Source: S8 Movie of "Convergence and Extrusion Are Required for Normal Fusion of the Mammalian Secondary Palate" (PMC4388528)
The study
The authors film the two palatal shelves of mouse embryos in explant culture as they meet, follow the cells of the epithelium between them (the medial epithelial seam, MES), and use drugs and mutants to test the role of actomyosin contractility.

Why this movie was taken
It is a drug-treated counterpart to films of untreated explants. The anterior palate was dissected at E14.5 from a Lifeact-mRFPruby transgenic mouse, in which all cells express a red fluorescent peptide that binds filamentous actin (shown in grey; brighter means more signal). It is treated with 50 μM blebbistatin, an inhibitor of non-muscle myosin II ATPase activity. Single panel, confocal, at the oral surface, with the explant in medium with low-melting agarose at 37°C. The caption says red arrowheads mark the leading edge and green arrowheads the lateral boundaries of the MES; none are visible in the first and last frames. One image every 15 min for 8 h; clock in h:min:s. Scale bar 20 μm.

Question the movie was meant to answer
With non-muscle myosin II inhibited, how do the palatal shelf edges, the epithelium between them and their filamentous actin behave over time?

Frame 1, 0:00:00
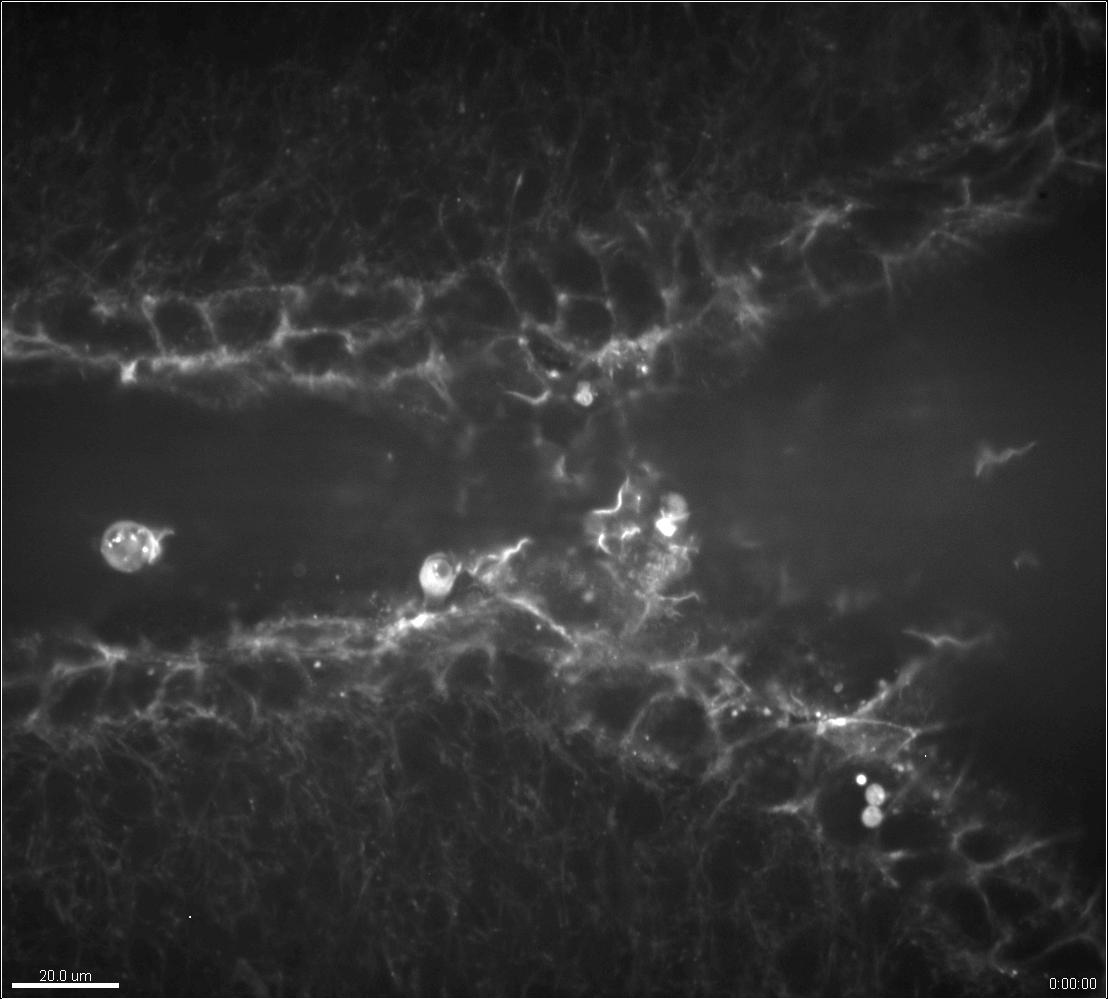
Two palatal shelves face each other across a gap, each a mesenchymal core, seen as a faint F-actin meshwork, covered by a thin epithelium whose cells are outlined by cortical actin. Along parts of the edge, rounded basal cells lie beneath a thinner, actin-rich layer at the free surface, probably periderm. In normal palate development, the facing epithelia adhere and merge into the MES. Its cells then rearrange, move and are lost by extrusion or death until the mesenchyme becomes continuous. Actomyosin is a good candidate to power this: myosin II pulling on cortical actin can shrink junctions, tense the tissue edge and squeeze cells out. In mouse mutants, reducing non-muscle myosin IIA and IIB leaves seam epithelium behind [PMC9188751]. Blebbistatin blocks that pulling without directly preventing actin polymerization, so the film tests what adhesion and protrusion can achieve alone.

In this surface plane the shelves are still mostly unfused, about 45–55 μm apart on one side and flaring wider on the other. A companion film 5 μm deeper, in what looks like the same explant, already shows epithelial contact at this time, so the gap here is the superficial part of a seam that has begun to close below. The surfaces come closest midway, where epithelial cells from one shelf bulge into the gap bearing bright, irregular actin ridges, and faint actin strands hint at contact with the other. Cortical actin persists despite the drug, but no continuous, straight actin cable runs along either edge. Bright round cells in or beside the gap are probably shed or dying; one frame cannot show when they left the epithelium.

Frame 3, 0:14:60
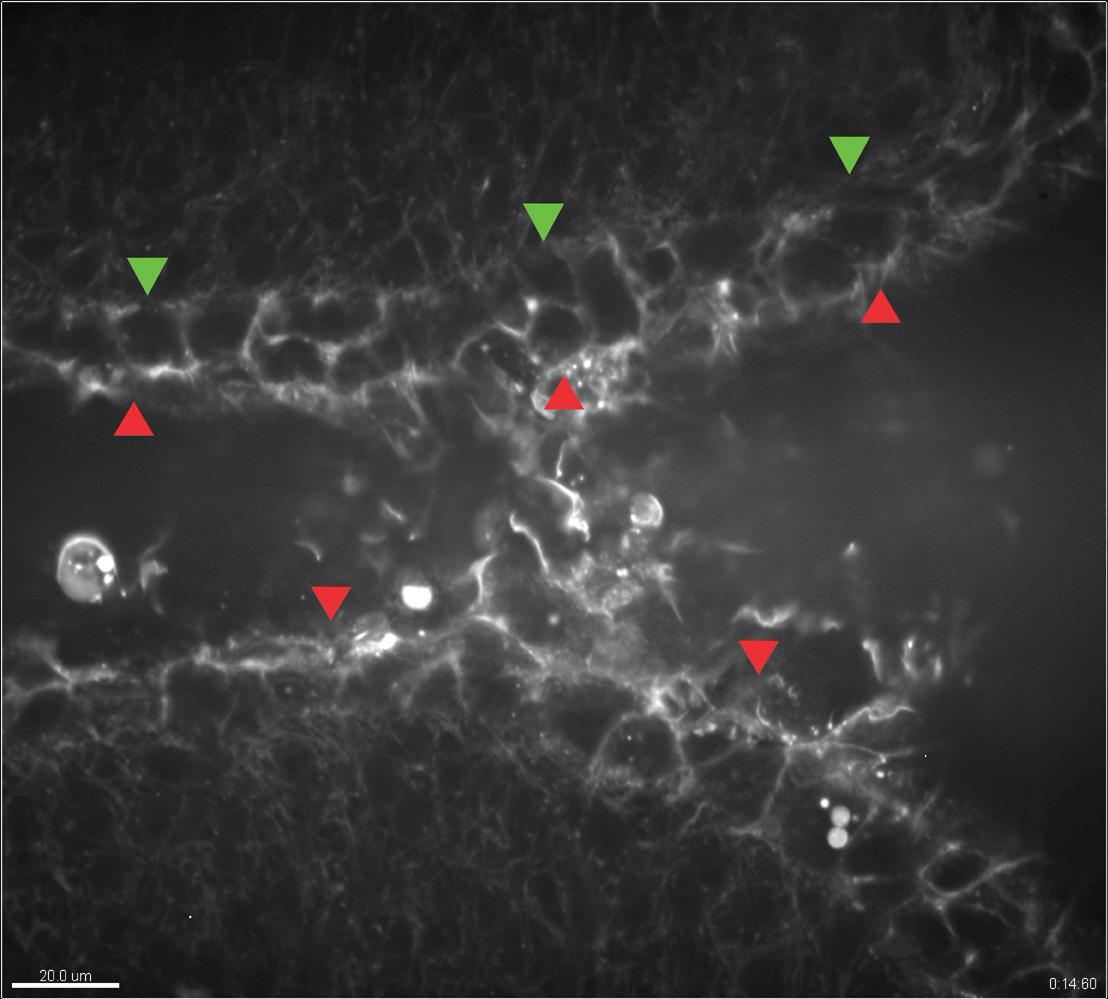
The facing epithelia are strengthening a cellular bridge where they were already closest, while the shelves themselves do not move closer. In 15 minutes, curved F-actin ridges and faint cell bodies have come to form a nearly continuous chain across the midpoint, supporting the earlier hint of contact. A small focal shift could reveal some of this, and adhesion itself is not labelled. On either side the marked leading edges stay about as far apart as before, so the bridge is not yet drawing the tissues together.

New wavy actin ridges also appear off the lower shelf on the wider side of the gap, probably ruffles or protrusions of surface cells. Actin polymerization can build these without myosin II, and in other cells blebbistatin often enhances protrusion. Pulling the edges together probably needs contractility, though one interval is too short to show that. The round cell beside the lower epithelium has become smaller and intensely bright, consistent with a dying cell condensing.

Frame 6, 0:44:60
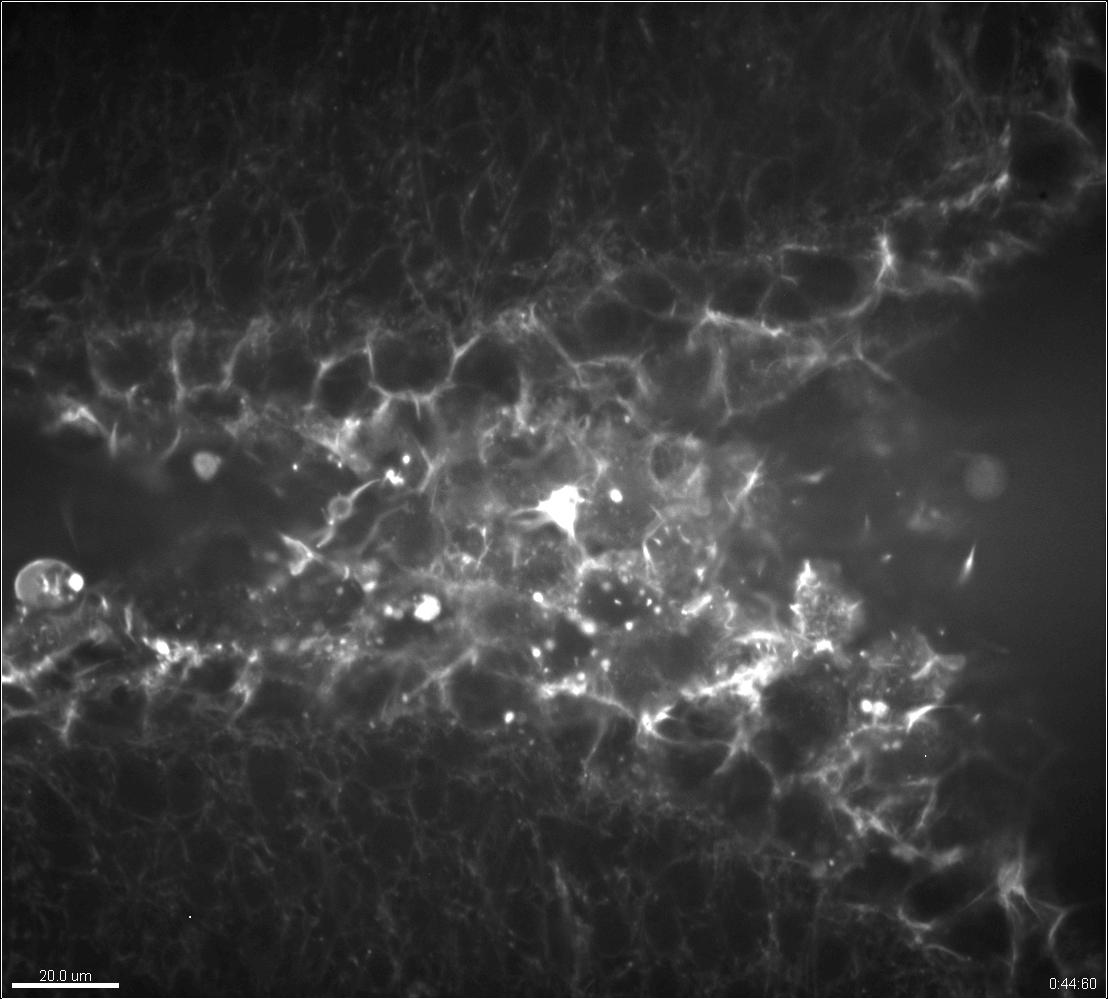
The epithelia are widening their bridge into a patch of cells, closing the gap locally mostly by filling it. At 15 minutes the link was a thin chain of ridges. By 30 minutes a diffuse F-actin sheet with rounded cell outlines spanned the gap, and it is now denser and roughly 60–70 μm wide. That is fast enough to suggest existing surface cells, probably periderm, spreading and piling up rather than dividing. Actin-driven protrusion and adhesion could do this with myosin II inhibited, though some cells may have come into focus.

On the narrow side the upper epithelium sits only about 5 μm closer to its partner, and thin actin-rich processes reach into the remaining gap. Both basal epithelial layers remain distinct beside the bridge, so this is contact, not a thinned seam.

A curved ridge within the bridge has given way to a compact, star-shaped actin focus. It could be collapsed protrusions, a dying cell or residual contraction; its fate should help distinguish these. The condensed cell persists beside the lower epithelium.

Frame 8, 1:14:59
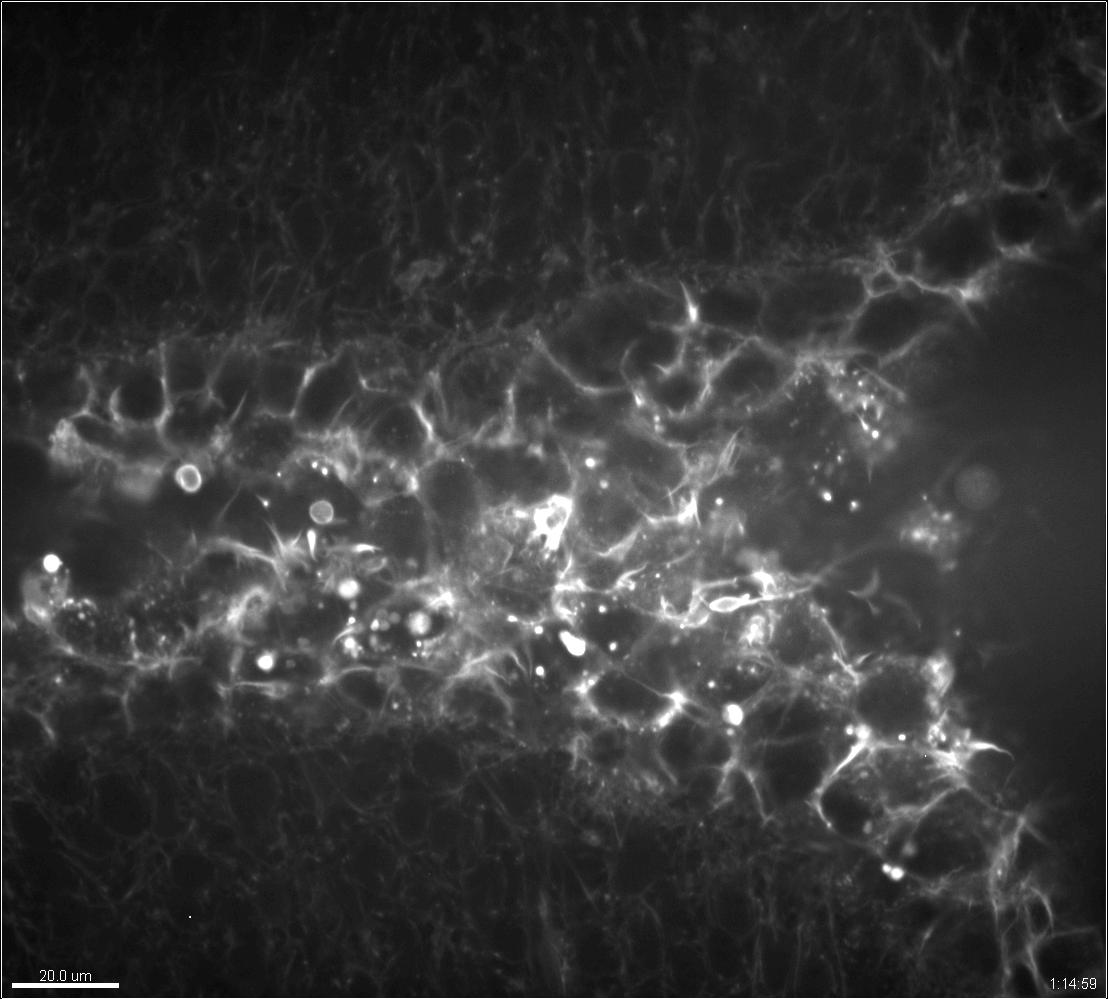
The surface epithelia are still closing the gap mainly by remodelling and spreading actin-rich cells, while the shelves approach only slightly. On the narrow side, new branching ridges project from the lower surface toward the upper epithelium. The open space beside the bridge shrinks from roughly 25 to 15 μm, but the two mesenchymal borders move only a few micrometres closer. On the wide side, the lower shelf's ruffles give way to a long, thin process along the bridge margin, consistent with ongoing actin polymerization.

The star-shaped focus first becomes spiky, then opens into a smaller, ring-like structure. That weakens the ideas of steady contraction or a condensing dead cell and favours turnover of protrusions, probably a folded ruffle. The bright condensed cell by the lower epithelium dims amid smaller bodies, perhaps fragmenting, and actin-rimmed spheres remain in the gap.

Basal cell outlines persist on both sides of the bridge, so its cells still add material between the shelves without forming a thin seam.

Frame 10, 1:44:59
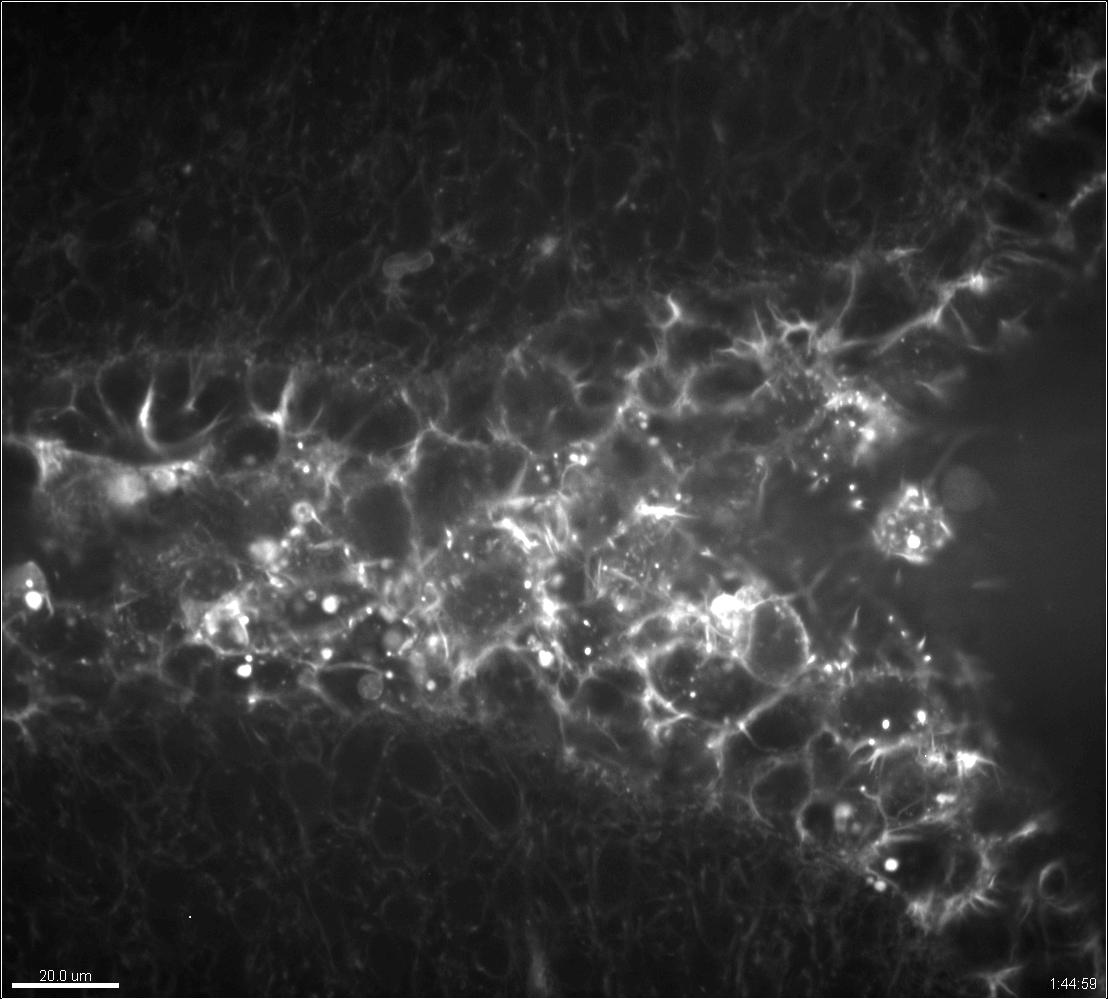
The surface epithelia keep filling the narrow side of the gap while the shelf tissue behind them does not advance. A diffuse F-actin sheet with rounded cell outlines now occupies most of the channel beside the bridge, leaving only a smaller opening at its far end. The two mesenchymal borders there are now roughly 70 μm apart, a few micrometres closer than half an hour earlier. The epithelium therefore gains contact and narrows slightly, but is still far from a thin seam. Spreading and piling up of existing cells explains the filling best, although some could have come into focus.

Actin structures inside the bridge turn over within one or two intervals. The ring left by the earlier star breaks into loose bundles, supporting the folded-ruffle reading. A new star in the lower epithelium appears and is gone 15 minutes later. The looped process at the bridge margin shortens and its loop compacts into a dense focus beside a rounded cell. Assembly and collapse evidently continue in blebbistatin; residual myosin may contribute.

In the wide gap, a speckled round cell sharpens into view, probably a loosely attached or shed surface cell.

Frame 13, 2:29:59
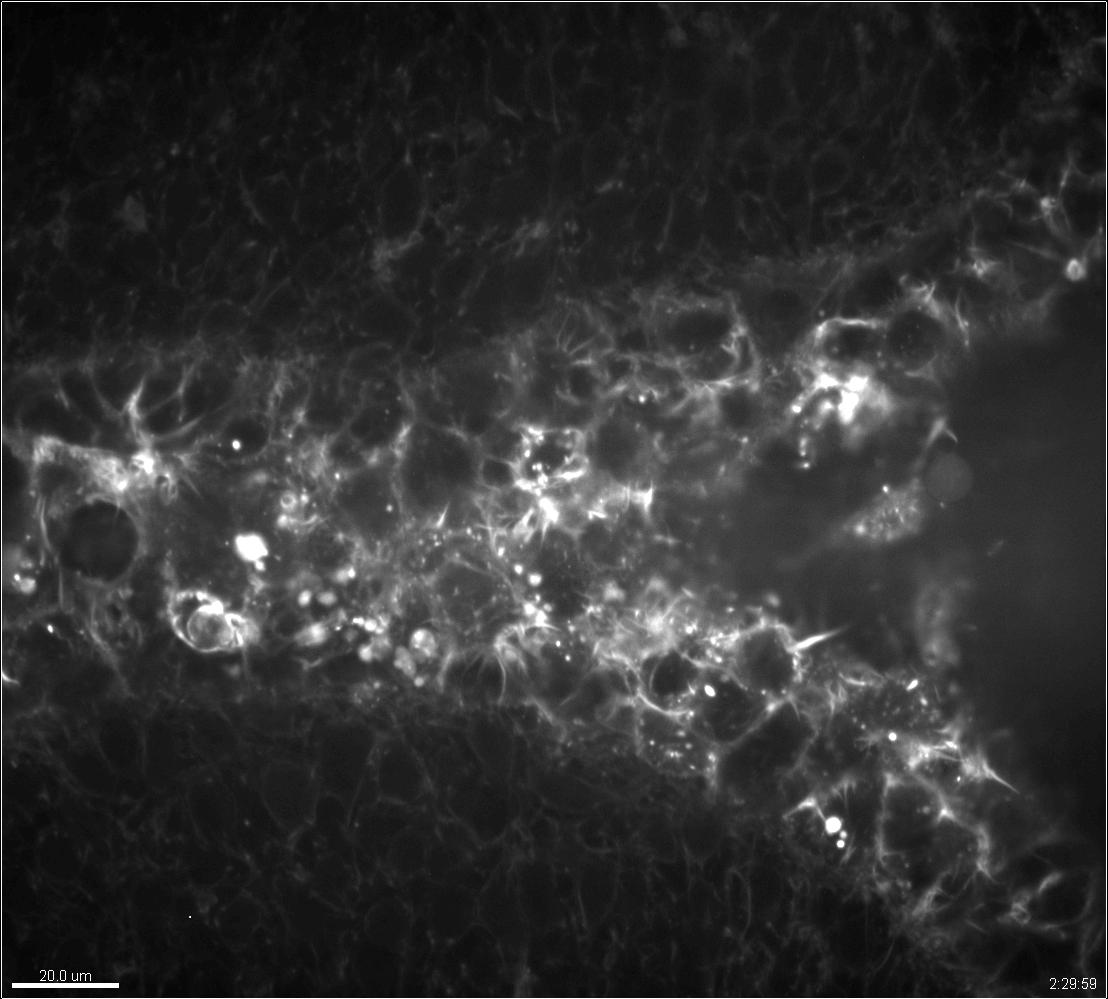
The epithelium keeps the shelves joined, but widening of the bridge has stalled. On the wide side, its edge stays put or recedes slightly, and the faint sheet there thins. Actin spikes on a cell at that edge appear and reorient between frames, so protrusion continues without net advance. The mesenchymal borders beside the bridge draw together slowly, from about 70 to 66 μm in 45 minutes, so the epithelium between them is narrowing a little. The mesenchyme behind the borders does not follow: it shifts a few micrometres away from the midline in the upper shelf and slightly away in the lower one. The narrowing is therefore not the shelves being hauled together.

Within the filled channel, a smooth, round, actin-poor space appears and then enlarges from about 11 to 15 μm in 15 minutes. It could be a swelling cell or trapped fluid; Lifeact alone cannot distinguish them. Nearby, an actin-rich collar has formed around a round body and persists for at least 30 minutes, possibly engulfment or stalled extrusion. Clustered small spheres beside it suggest cell debris. Extrusion in other epithelia often uses a contractile ring, so blebbistatin could slow clearance, but this needs an untreated comparison.

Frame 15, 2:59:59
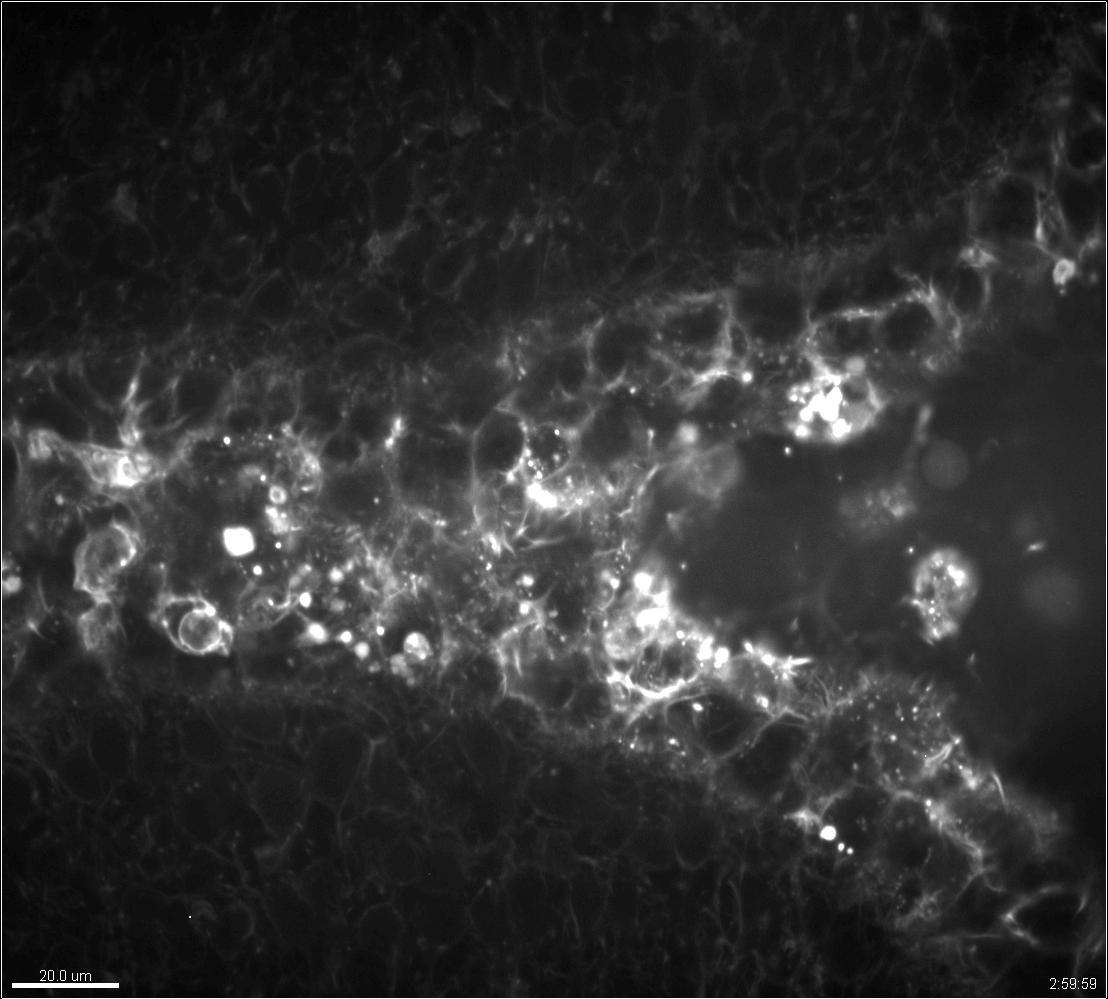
The epithelial bridge still holds the shelves together, but its wide-side margin loses ground. The faint sheet there thins and the edge recedes perhaps 5–10 μm, while the mesenchymal borders on the narrow side stay about 65 μm apart. Protrusion continues without lasting advance: the spike on the margin cell shortens as bright, globular actin builds up nearby.

Surface cells along the gap are also rounding. On the upper edge, an irregular actin mass becomes a compact cell packed with bright globules, bulging into the gap, which suggests blebbing or early death. Another speckled round cell in the gap sharpens, probably drifting into focus. These cells could be periderm detaching, which need not require contractility.

The smooth space in the filled channel is gone within 15 minutes, replaced by an actin-laced body that is then smaller and rimmed. This argues against steadily growing trapped fluid; a cell may have moved in, or a swollen one rebuilt its cortex. The collared body nearby stays put, consistent with slow clearance.

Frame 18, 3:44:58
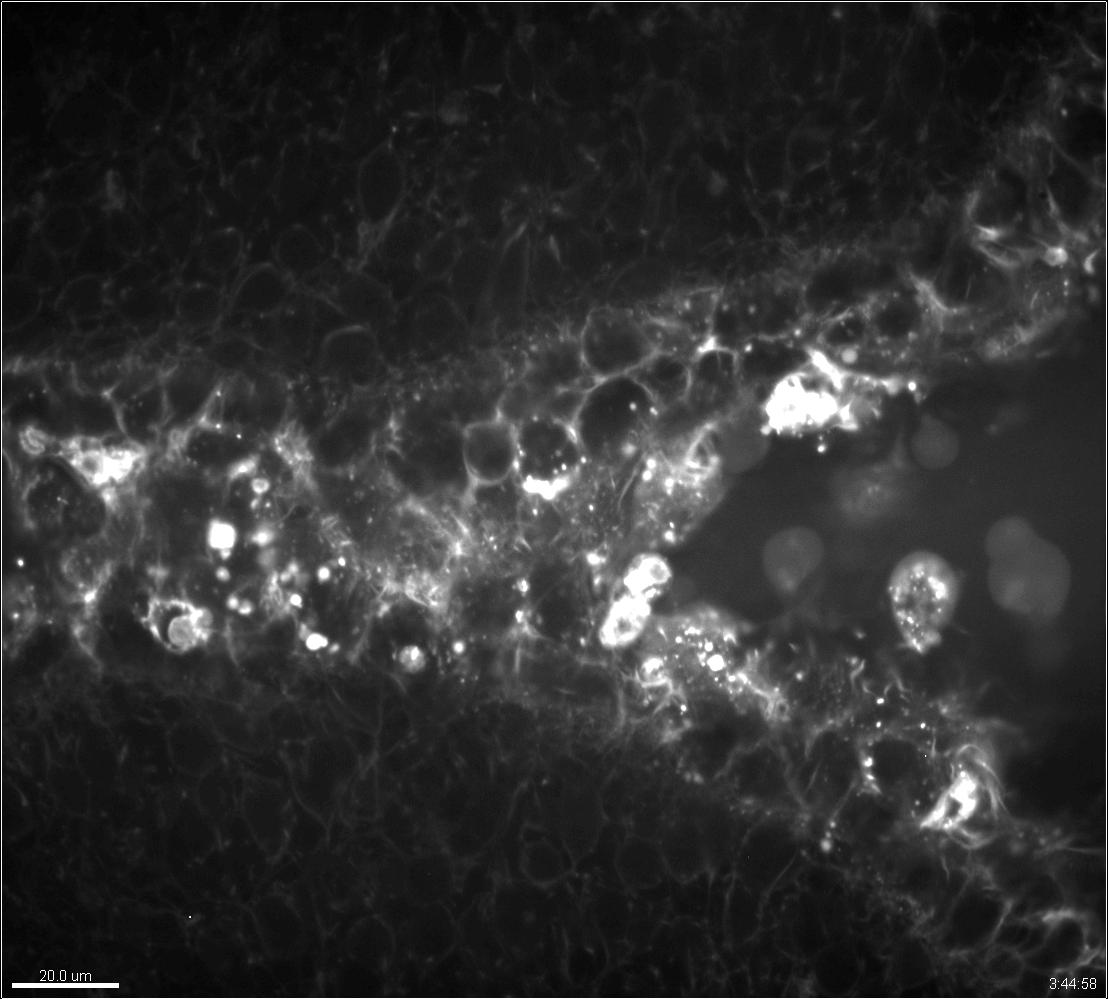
Surface cells along the gap are condensing their actin into compact, rounded forms, while the epithelium behind them narrows but stays far too thick to be a thin seam. At the bridge margin, a loose cluster of globules and ridges gathers under a curved actin rim, then by 3:44 resolves into two dense, touching bodies. These are probably rounding or dying cells, or fragments of one. Division is less likely, because cytokinesis usually needs myosin II. The bulging cell on the upper edge becomes a solid actin-rich mass but stays attached, and another focus builds along the lower edge. Such compaction could reflect residual contractility or adhesion loss and actin collapse.

Beside the condensed pair, the upper part of the bridge sheet advances again by perhaps 5–10 μm, so the earlier retreat was not permanent. The mesenchymal borders beside the bridge come roughly 5–8 μm closer, to about 55–60 μm, mainly as the lower border moves up. The mesenchyme behind each border keeps shifting outward, so the shelves are not being pulled together. The collared body remains in place, further supporting slow clearance. Smooth, actin-poor spheres enlarge in the gap, possibly swollen dying cells or blebs, though focus may contribute.

